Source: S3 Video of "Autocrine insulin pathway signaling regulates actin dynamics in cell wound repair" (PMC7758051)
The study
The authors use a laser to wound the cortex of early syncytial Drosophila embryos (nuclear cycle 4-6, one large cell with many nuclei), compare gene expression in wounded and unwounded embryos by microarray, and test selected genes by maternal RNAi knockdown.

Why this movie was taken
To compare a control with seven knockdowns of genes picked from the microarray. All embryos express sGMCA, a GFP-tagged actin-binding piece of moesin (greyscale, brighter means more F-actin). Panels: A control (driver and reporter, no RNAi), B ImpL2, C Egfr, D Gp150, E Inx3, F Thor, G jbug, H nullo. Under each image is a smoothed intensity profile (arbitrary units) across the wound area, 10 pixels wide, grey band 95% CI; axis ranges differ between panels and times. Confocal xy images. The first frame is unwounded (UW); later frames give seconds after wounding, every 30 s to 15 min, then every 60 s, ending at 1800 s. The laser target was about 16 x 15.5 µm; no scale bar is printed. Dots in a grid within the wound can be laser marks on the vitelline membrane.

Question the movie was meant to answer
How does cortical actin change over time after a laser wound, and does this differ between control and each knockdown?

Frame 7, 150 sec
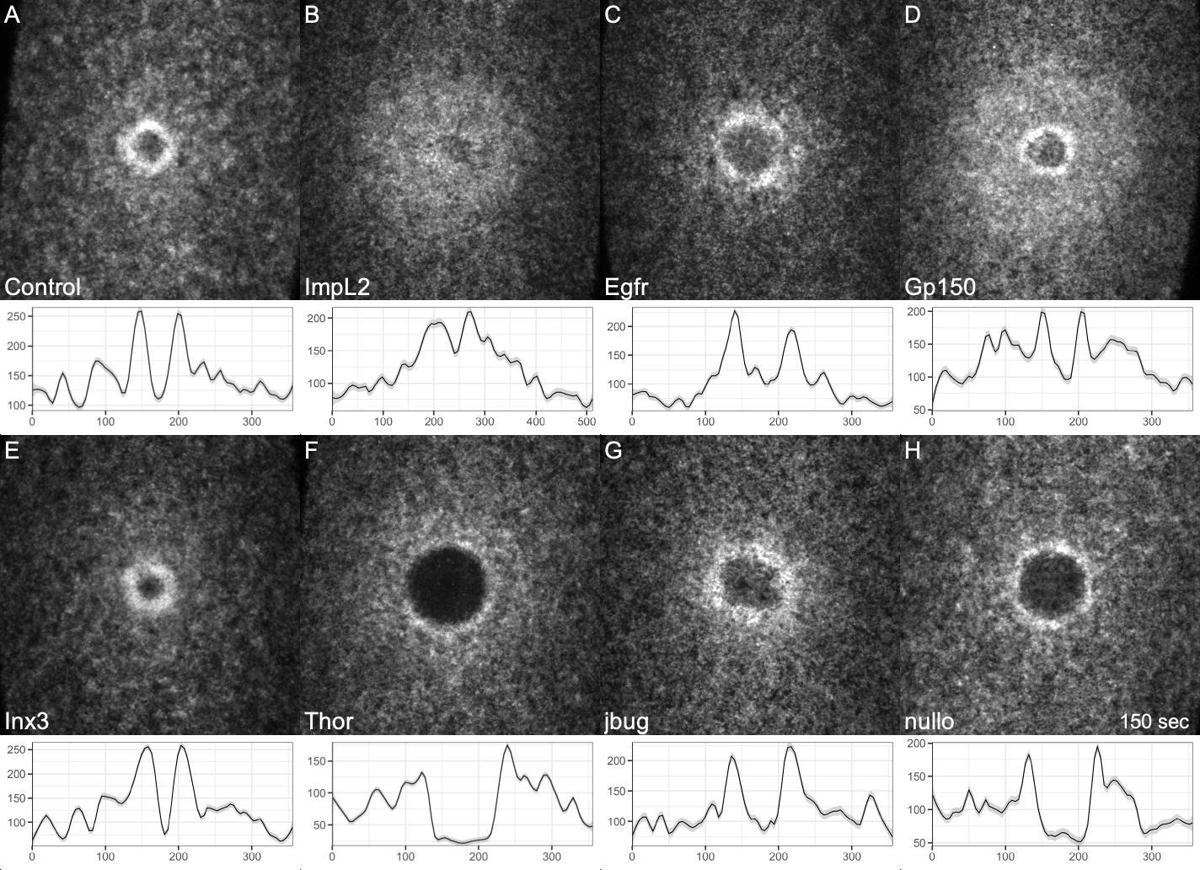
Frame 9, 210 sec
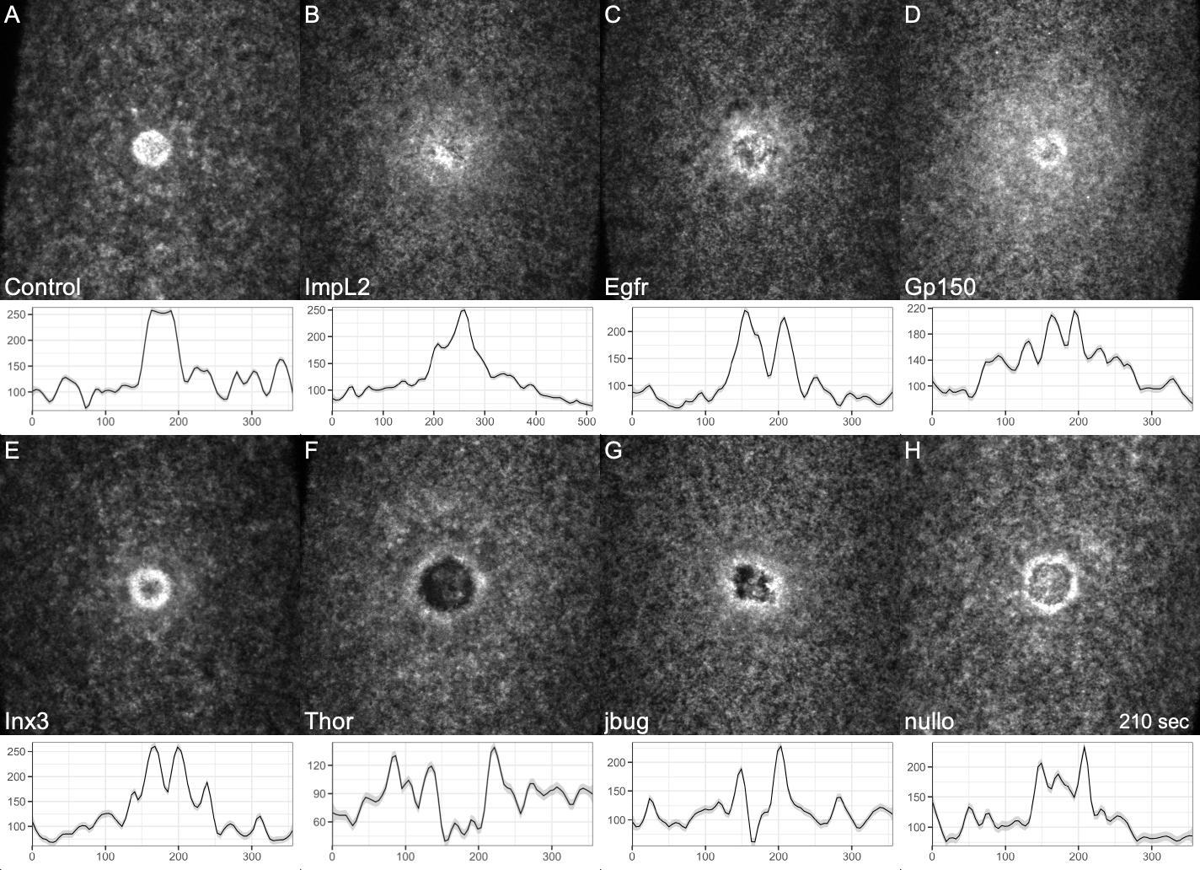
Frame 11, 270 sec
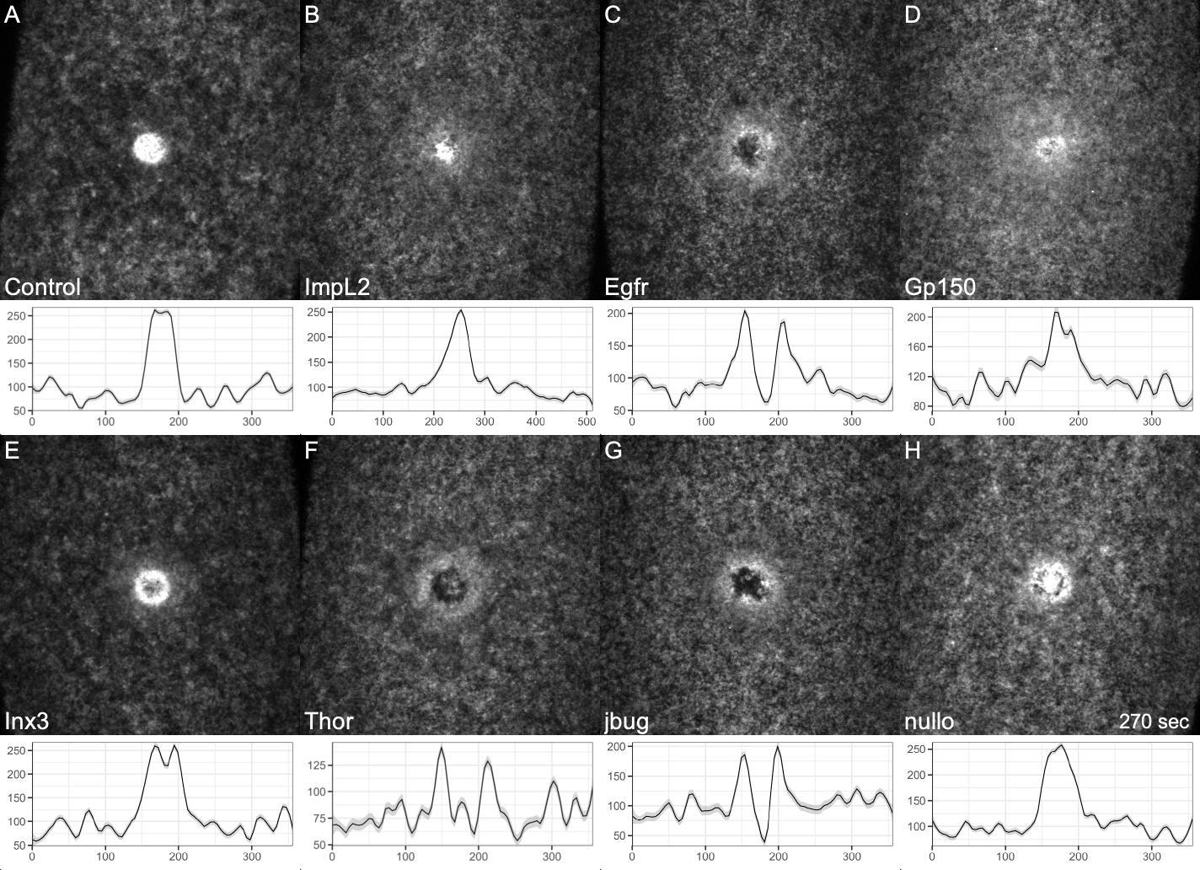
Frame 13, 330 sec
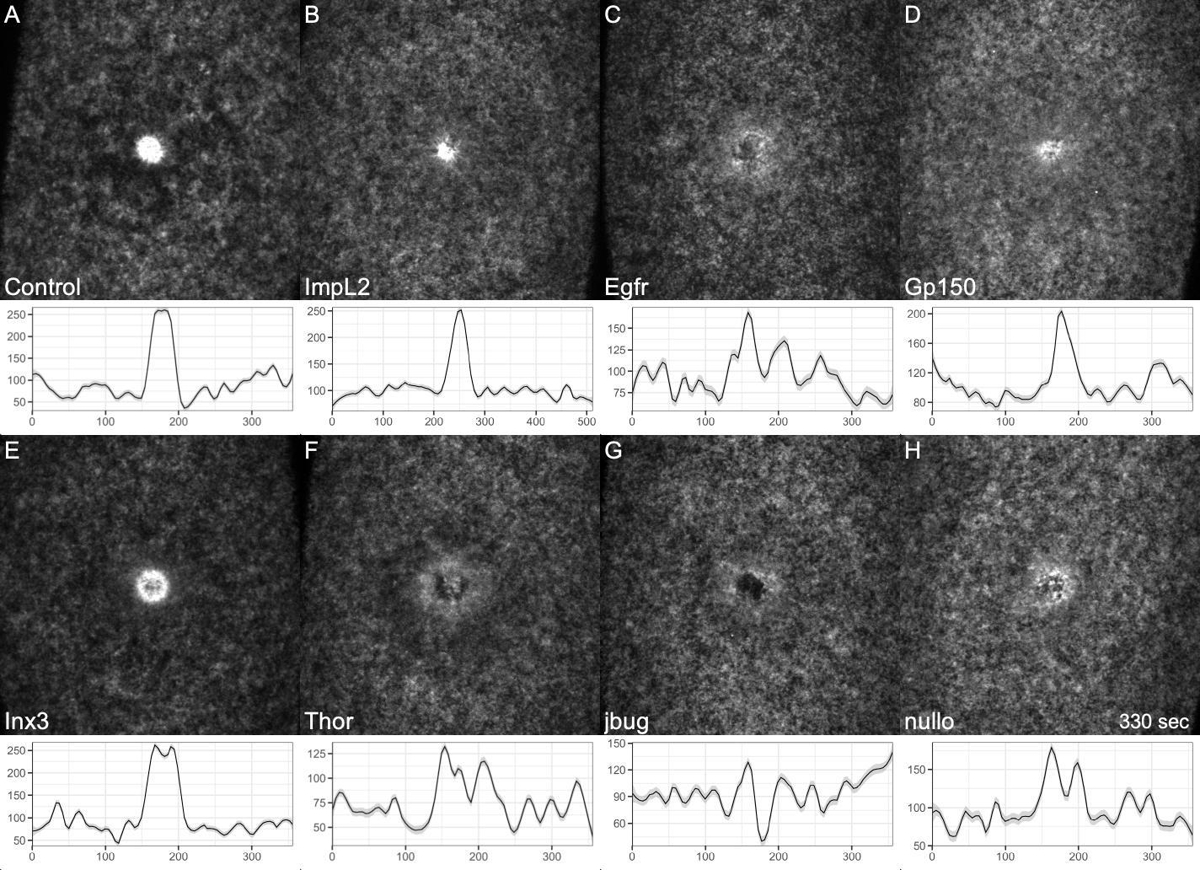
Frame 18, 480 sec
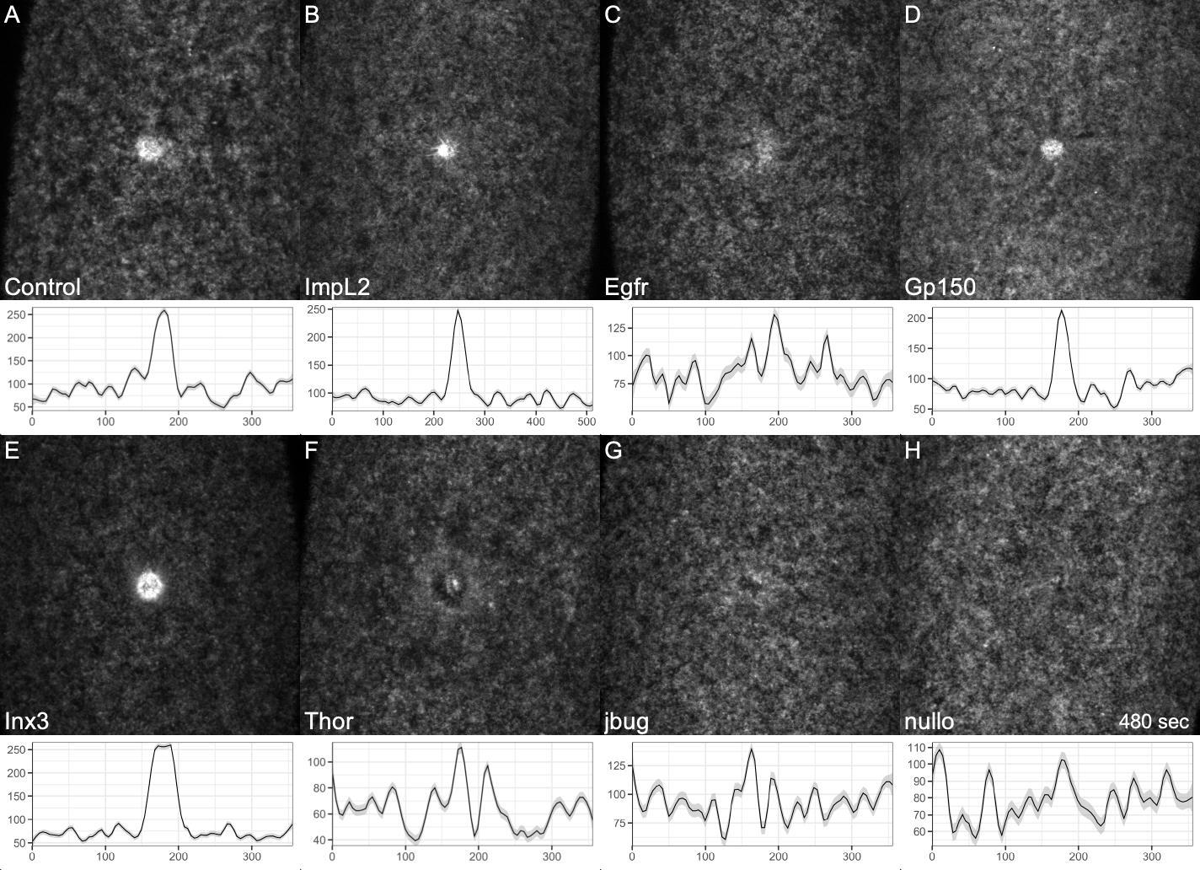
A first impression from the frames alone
The wound interior fills with dense F-actin inside a wide ring, then core and ring vanish within a few minutes with no lasting plug. Seen: at 180-210 s the ring is still wide, yet signal returns across the interior, too broadly to be rim blur. By 270 s the profile is a single peak near 255 with dark pores between core and rim. By 330 s it splits into weaker twin peaks, and by about 420 s the site matches its surroundings, while the control holds a dense disc at that time. Inference: de novo assembly across the plugged gap may be separable from ring contraction, and the fill may be turned over early. A porous fill detached from the ring suggests poor mechanical coupling. A change in focal plane in one embryo remains possible.

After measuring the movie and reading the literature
Actin briefly fills the nullo wound, then vanishes
In the one nullo-depleted fly embryo shown, actin fills the inside of a laser wound while the surrounding ring is still wide, and both fade within about three minutes while the control keeps a bright plug; the paper and a later review already report the filling and the early loss.

An early fly embryo repairs a hole in its cortex by sealing it with membrane and drawing a ring of actin inward. In the control embryo the ring closes to a small bright disc that remains for minutes. The first reader noticed that in the nullo knockdown actin fills the wound inside a still wide ring and that everything soon disappears.

What cannot be tested comes first. There is one nullo embryo, with no z view, no membrane or myosin marker and no turnover measurement. Whether the fill is newly assembled, and whether weak anchoring causes its loss, stays open.

The observation itself is sound (1 of 1 embryo). At 180 s the ring has a radius of about 9.5 µm, yet the interior is evenly raised. At 210-270 s a bright core is separated from the ring by a darker gap, which blur from the rim would not give. Central signal halves between 270 and 330 s and the excess is gone by 420-450 s, when the control centre is still bright. Surrounding cortex stays sharp and the core becomes more textured, not blurred, as it dims.

Three measurements go against a stronger story. Nullo fills slightly later than the control, not earlier: 171 against 139 s. Nullo is not special: 10 of 28 panels, nullo included, lose most of their interior actin by 450 s, several leaving a dark hole. And filling is not clearly independent of the ring. A first comparison found no relation between filling time and ring radius, but it used the radius at the moment of filling. With the radius at a fixed 150 s, panels with wider rings fill later (Spearman 0.59, p=0.001). Total excess is also nearly flat while the centre brightens, as redistribution from the ring would give. So ring and core are separate in space, but separate control is not shown.

The paper already reports the finding. It says nullo and jbug wounds are defined by pronounced actin inside the wound and marks it in the Fig 4H' kymograph, which also shows the early loss. It describes brief filling for insulin-pathway genes and GstD1/GstD2, and arrows interior actin widely in Figs 6, 8, 9 and the supplements. The group's later review names nullo for premature ring disassembly and suggests poor anchoring, close to the reader's weak coupling.

What is left as new is a measured time course in one embryo. The observation is accurate; as a discovery it scores low.

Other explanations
1. Inflow or shedding from the contracting ring, about 0.25. For: excess within 50 px is nearly flat at 180-240 s (387k, 426k, 399k) while the central excess rises 9k, 49k, 80k; and fill time follows ring size at 150 s in 3 of 4 definitions tested. Against: interior is flat or centre-peaked with a gap next to the ring. Clipping prevents a strict budget. 
2. Wound floor moving back into the imaged slab, about 0.15 as main cause, plausible as part of the first return. For: most panels go dark then bright. Against: stacks of 17-20 µm were taken; surrounding sharpness is steady; the core reaches 2.7 times the surround. 
3. Vitelline laser dots: about 0.02 for the fill; unresolved for the pores. 
4. Embryo variation rather than nullo RNAi: area and ring measures have n>=10 but interior actin is not quantified, so the detailed time course may be particular to this embryo.

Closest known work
PMC7758051 (opened): nearest; the same nullo embryo type and movie, interior actin stated and arrowed; no interior time course. PMC9497110 (opened, passages): same group's review; nullo knockdown gives premature ring disassembly, a non-compact, apparently unanchored ring, degraded quickly; covers the loss and the coupling idea. PMC12924074 (opened, passages): jeb and LpR2 knockdowns also accumulate F-actin inside the wound; other genes. PMC10036328 (opened, passages): SCAR knockdown, premature ring disassembly; other gene. PMC6636100 (abstract only, not opened): HeLa wounds. What is left as new: only the measured time course and the core-ring gap in one embryo.

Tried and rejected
Fixed clock independent of ring size: rejected as a claim. Nullo filling earlier than control: rejected, later at every threshold. Nullo as unique: rejected, 9 other panels collapse similarly. Rim blur: rejected by the gap. Focus change, drift, bleaching, repeated frames: none explains the loss. Automatic ring radius fails once the core outshines the ring, so later radii were not used. Strict actin budget abandoned because of clipping.

